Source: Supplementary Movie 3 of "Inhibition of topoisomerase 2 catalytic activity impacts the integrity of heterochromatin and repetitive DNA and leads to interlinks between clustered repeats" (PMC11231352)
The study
The authors treat cultured mouse and human cells with ICRF-193, a drug that blocks the catalytic (ATPase) activity of topoisomerase 2 (Top2), and study Top2 behaviour, DNA damage and genome stability.

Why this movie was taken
It is one of three FRAP (fluorescence recovery after photobleaching) movies; the other two show an untreated cell and a cell given ICRF-193 alone. Here a live NIH3T3 mouse fibroblast overexpressing wild-type Top2α-YFP (green) was pre-treated with the sumoylation inhibitor ML-792 (about 1 h), then with ICRF-193 for 4 h. Single panel, confocal, 37 °C. By the methods there are 100 scans, 500 ms apart, 3 of them before the bleach. The bleached area is not marked in the frames supplied. The printed clock ends at 13:45:00, which fits 500 ms having been entered as 500 s; the real length is then about 49.5 s. Scale bar 10 µm.

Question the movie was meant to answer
How does Top2α-YFP fluorescence in the bleached area and elsewhere in the nucleus behave over time after the bleach under this combined treatment?

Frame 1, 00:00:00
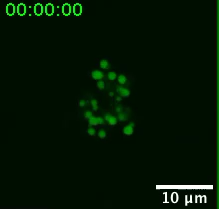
Topoisomerase 2α is an ATP-driven dimeric clamp: it cuts one DNA duplex, passes another through, reseals the break and reopens, so the enzyme normally binds and leaves chromatin repeatedly. ICRF-193 bridges the two ATPase domains and is known to hold the clamp closed around DNA after resealing. ML-792 inhibits the SUMO-activating enzyme, so SUMO-dependent handling of trapped Top2, such as extraction or degradation, should be impaired. FRAP will test whether Top2α-YFP still exchanges: mobile enzyme would refill a bleached area, while trapped enzyme would leave it dark.

At this first scan, which should precede the bleach, Top2α-YFP is concentrated in about twenty rounded foci, many 1–2 µm across and some touching, with very little signal between them. Their size, number and scatter through the nucleus fit mouse chromocenters, the clusters of satellite-rich pericentromeric heterochromatin, although no DNA or heterochromatin marker confirms this. The foci alone do not report drug trapping, because Top2α-YFP forms similar foci in the study's untreated cell. What differs is the space between: that cell has a clear nucleoplasmic pool, the ICRF-193-alone cell a fainter one, and this cell almost none. Closed clamps may therefore have drained the free pool, but expression level or a different display range could also explain this. The dimmer foci may hold less enzyme or lie out of focus. Enrichment alone does not reveal mobility; the bleach must do that.

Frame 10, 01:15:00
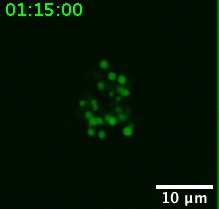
The bleach has destroyed the YFP on Top2α in one large focus, and unbleached enzyme replaces very little of it. This oval focus stays bright through the third scan and falls to about 8% of its starting signal by the fourth, confirming that the first scan preceded the bleach. Its chromatin and Top2α are presumably still there, with only the fluorophore lost. Over the next 3 s of real time the haze rises slightly, to about 11%, evenly across the focus. This could be a small mobile pool returning, although video compression can blur so faint a change. Most of the remaining haze is probably incomplete bleaching or out-of-focus signal.

Neighbouring foci, some only 1–2 µm away, keep their shape and most of their signal. The nearest lose about 7–12% at the bleach itself, as stray bleaching light would cause, while distant ones are unchanged, so they are not visibly giving up Top2α to the bleached site. This fits closed clamps held on DNA, with little free enzyme to refill the site. In other FRAP work, untreated Top2α exchanges within seconds on mitotic chromatin (PMC6429393) and rapidly in the interphase nucleoplasm (PMC8563764), so slower exchange in dense foci remains possible this early. This cell alone cannot separate the ML-792 contribution from that of ICRF-193.

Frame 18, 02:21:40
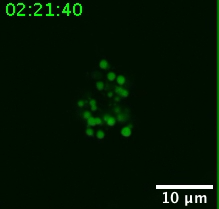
Top2α-YFP stops returning visibly to the bleached focus, now about 7 s of real time after the bleach. The small early rise levels off, and the focus holds at about 11% of its pre-bleach signal throughout this interval, with no preferential filling of its rim or centre. A large free pool arriving from the nucleoplasm and binding would have continued to fill the focus. The persistent deficit therefore strengthens the case for a largely immobile population, probably ICRF-193-closed clamps held on DNA, although exchange over tens of seconds is not yet excluded.

The unbleached foci also hold their enzyme: the bright ones stay compact, and none visibly spreads into the space between them. They shift together by at most about 0.3 µm, mostly in the last scan and more at the end of the nucleus farther from the bleached focus. This looks like slight nuclear movement or stage drift rather than Top2α moving between foci. Small changes in the dimmer foci probably reflect the same shift through the focal plane.

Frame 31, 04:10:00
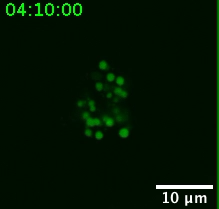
Top2α-YFP remains locked out of exchange with the bleached focus, which is still only a faint haze about 13–14 s of real time after the bleach, with no clear filling at its rim or centre. Molecules cycling on and off within a few seconds should have partly refilled it by now. This further favours mostly long-lived binding, probably by ICRF-193-closed clamps on DNA, although a small mobile fraction or slower exchange could escape the eye.

The unbleached foci remain compact and separate, so their enzyme is not visibly dispersing. They shift together by about 0.1–0.4 µm, most at the end of the nucleus away from the bleached focus. This pattern fits slight nuclear rotation plus drift, rather than stage drift alone, with the foci probably carried along by their chromatin. Some small, dim foci fade further, including one beside the largest focus; movement out of the focal plane explains this more simply than selective release.

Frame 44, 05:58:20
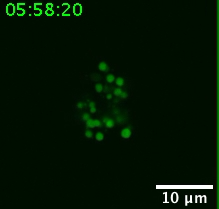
Top2α-YFP still fails to repopulate the bleached focus, which remains a faint haze about 20 s of real time after the bleach. The absence of visible filling now argues against most of the enzyme exchanging within 10–20 s, as expected if ICRF-193-closed clamps stay on their DNA. A small mobile fraction would need intensity measurements to detect.

The unbleached foci keep their enzyme as the nucleus shifts. Most move together by about 0.2 µm, but the largest gradually moves about 0.3 µm away from its neighbours without shedding signal. The whole-nucleus rotation and drift proposed earlier therefore cannot explain all the motion; local nuclear deformation or chromatin movement probably contributes, carrying the bound enzyme along. Some dim foci near that side of the nucleus fade while a tiny one on the opposite side becomes clearer, which fits tilt through the focal plane better than enzyme release.

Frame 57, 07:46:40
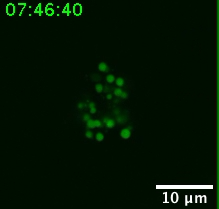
Top2α-YFP still has not visibly refilled the bleached focus, which stays at the same faint haze about 26–27 s of real time after the bleach. The unbleached foci a micron or two away stay bright and compact, so a large supply of fluorescent enzyme sits nearby but is not visibly redistributing. A pool cycling on and off over 10–20 s should have replaced much of the lost signal by now. Residence on chromatin therefore probably exceeds this window for most molecules, as expected of ICRF-193-closed clamps, although a small mobile fraction could go unseen.

The foci shift by only about 0.1 µm. The largest stops moving away from its neighbours and wavers slightly back toward them, so the earlier separation was not a sustained drift. Small, reversible chromatin or nuclear movement, carrying bound enzyme with it, is the likelier cause. The faint foci near it vary only slightly, with no sign of enzyme release.

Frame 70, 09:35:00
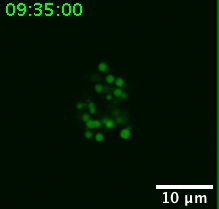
Top2α-YFP still has not visibly returned to the bleached focus, about 33 s of real time after the bleach. The haze there is essentially unchanged, while foci a micron or two away keep compact, bright stores of enzyme. The observation now covers the seconds-to-tens-of-seconds range in which untreated Top2α exchanges in other work, so slow but otherwise normal cycling is a weaker explanation. Most molecules probably remain on their DNA as closed clamps. The movie does not show whether blocking sumoylation adds to this retention, only that retention persists with SUMO conjugation inhibited.

The largest focus moves about 0.15 µm toward its neighbours and then most of the way back, without losing signal. This supports small, reversible chromatin or nuclear movement carrying bound enzyme. The other foci shift only about 0.1–0.2 µm, and the dim ones vary slightly, as expected from small focal changes, with no visible release into the nucleoplasm.

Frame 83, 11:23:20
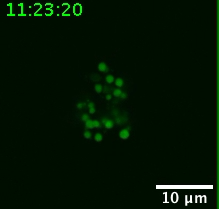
Top2α-YFP remains held in place: about 40 s of real time after the bleach, the bleached focus is still the same faint haze, with no filling from its rim or centre. Nearby foci stay bright and sharply bounded, so the missing signal cannot be blamed on a lack of fluorescent enzyme. Each added interval without return lengthens the probable residence time, as expected of ICRF-193-closed clamps. Dense heterochromatin could slow diffusion, but would be unlikely on its own to block visible return this long. A small mobile fraction still needs intensity measurements.

The nucleus moves slightly, carrying the enzyme with it. Foci at the end farther from the bleached site shift together by about 0.1–0.2 µm, while those near it barely move, again fitting slight rotation or deformation. The largest focus briefly edges away from its neighbours and returns, another small reversible movement without visible loss of enzyme.

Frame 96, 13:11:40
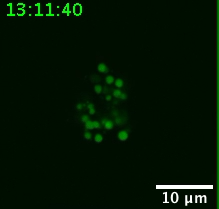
Top2α-YFP ends nearly the whole record still almost unexchanged: about 46 s of real time after the bleach, the bleached focus remains a faint haze, steady at about 15% of its starting signal once scanning bleach is allowed for, while foci a micron or two away keep bright, sharply bounded stores of enzyme. Most molecules in this focus therefore probably stay bound for longer than the recording, consistent with ICRF-193-closed clamps. A small mobile fraction, or release over minutes, cannot be excluded. With SUMO conjugation inhibited, the enzyme remains held, but this cell alone cannot show whether ML-792 changes this.

Chromatin still moves with its enzyme. Foci at the end of the nucleus farther from the bleach swing sideways by about 0.3 µm over some 5 s, then return mostly in one 0.5 s step just before the end of this interval, fitting slight nuclear rotation. The largest focus also moves about 0.2 µm closer to its neighbours, reversing much of its earlier separation without losing signal. The small focus beside it dims, probably by leaving the focal plane.

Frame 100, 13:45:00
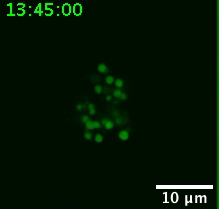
Top2α-YFP ends the record with almost no exchange: about 48 s of real time after the bleach, the bleached focus is the same faint haze, and the unbleached foci remain compact and bright. In these last 2 s little changes except a slight outward move of the largest focus, about 0.1 µm and mostly in the final scan, with no loss of signal. This again fits small local movement of chromatin carrying its enzyme.

Corrected for scanning bleach, the focus has risen from about 8% of its starting signal to 15%, regaining about 8% of what it lost. Half of that small gain came in the first 3 s and the rest by about 30 s, so any mobile fraction is small; focal shift or compression could supply part of it. Most of the enzyme probably stays bound for longer than the recording. ICRF-193-closed clamps on satellite DNA are the simplest explanation, although a gel-like accumulation of overexpressed protein could look similar. The study's untreated cell regains about three quarters of its loss in a similar time, and the ICRF-193-alone cell about a fifth. Blocking sumoylation evidently does not restore rapid exchange; whether it strengthens retention cannot be judged from one cell each, with differently placed bleaches.

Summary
Top2α normally clamps DNA, passes one duplex through another, reopens and leaves. ICRF-193 is known to hold the clamp closed; ML-792 blocks new SUMO conjugation, which may help process trapped enzyme. At clock 00:00:00, Top2α-YFP is concentrated in about twenty foci resembling mouse chromocenters, with little visible signal between them. Between the third and fourth scans (about 00:16:40–00:25:00, or 1–1.5 s real time), the bleach reduces one large oval focus to about 8% of its signal. Allowing for scanning bleach, it creeps to 11% in 3 s and to 15% by about 30 s, then stays there until 13:45:00, about 48 s after the bleach, although bright foci lie a micron or two away. These stay compact, without visible spreading of enzyme. The foci together shift by about 0.75–1 µm, with small local movements, and some dim ones fade, probably through focal change. The simplest reading is that most enzyme in the bleached focus stays bound longer than the recording, probably as closed clamps.

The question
Top2α-YFP regains only about 8% of the signal lost from the bleached focus, hardly visible by eye, and the other foci keep their separation and most of their signal. The contrast between 00:00:00 and 02:21:40 shows the loss; 07:46:40, 11:23:20 and 13:45:00 show that it persists. The bright foci end about 10–20% dimmer, much as in the untreated cell, so scanning bleach and focal change explain this better than release. Measured the same way, the untreated cell regains about 75% of its loss and the ICRF-193-alone cell about 18%. Exchange is therefore strongly reduced under ICRF-193 with or without ML-792. Whether ML-792 reduces it further is open: each condition is one cell, the other two bleaches cover only part of a focus, and release over minutes would be missed. Many cells with matched bleaches would settle it.

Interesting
1. Overexpressed Top2α-YFP leaves almost no visible pool between foci. The untreated cell already has similar foci, so the drug need not create them, but it has a clearer nucleoplasmic pool. Closed clamps may have accumulated on satellite DNA, draining free enzyme; expression level or display range could also differ. Imaging one cell before and during drug treatment with a satellite-DNA marker, and comparing a clamp-defective or drug-resistant mutant, would test this.

2. In a paired focus near the nuclear edge, the outer lobe dims by about 40% while the inner brightens by about 10% between 00:00:00 and 07:46:40. Local chromatin rotation through the focal plane is likelier than enzyme transfer, with moderate confidence. Rapid z-stacks with a DNA marker, and bleaching one lobe, would separate them.

3. The bleached haze moves with neighbouring foci, by roughly 0.8 µm, and keeps its oval outline. It probably contains residual fluorescent enzyme held in that focus, although out-of-focus signal could contribute. Confidence is moderate. The other movies happen to bleach part of a focus: the untreated one evens out within the recording, while with ICRF-193 alone the bright cap stays beside the dark part, so enzyme barely mixes even inside a focus. A salt wash would help distinguish closed clamps from a protein gel.

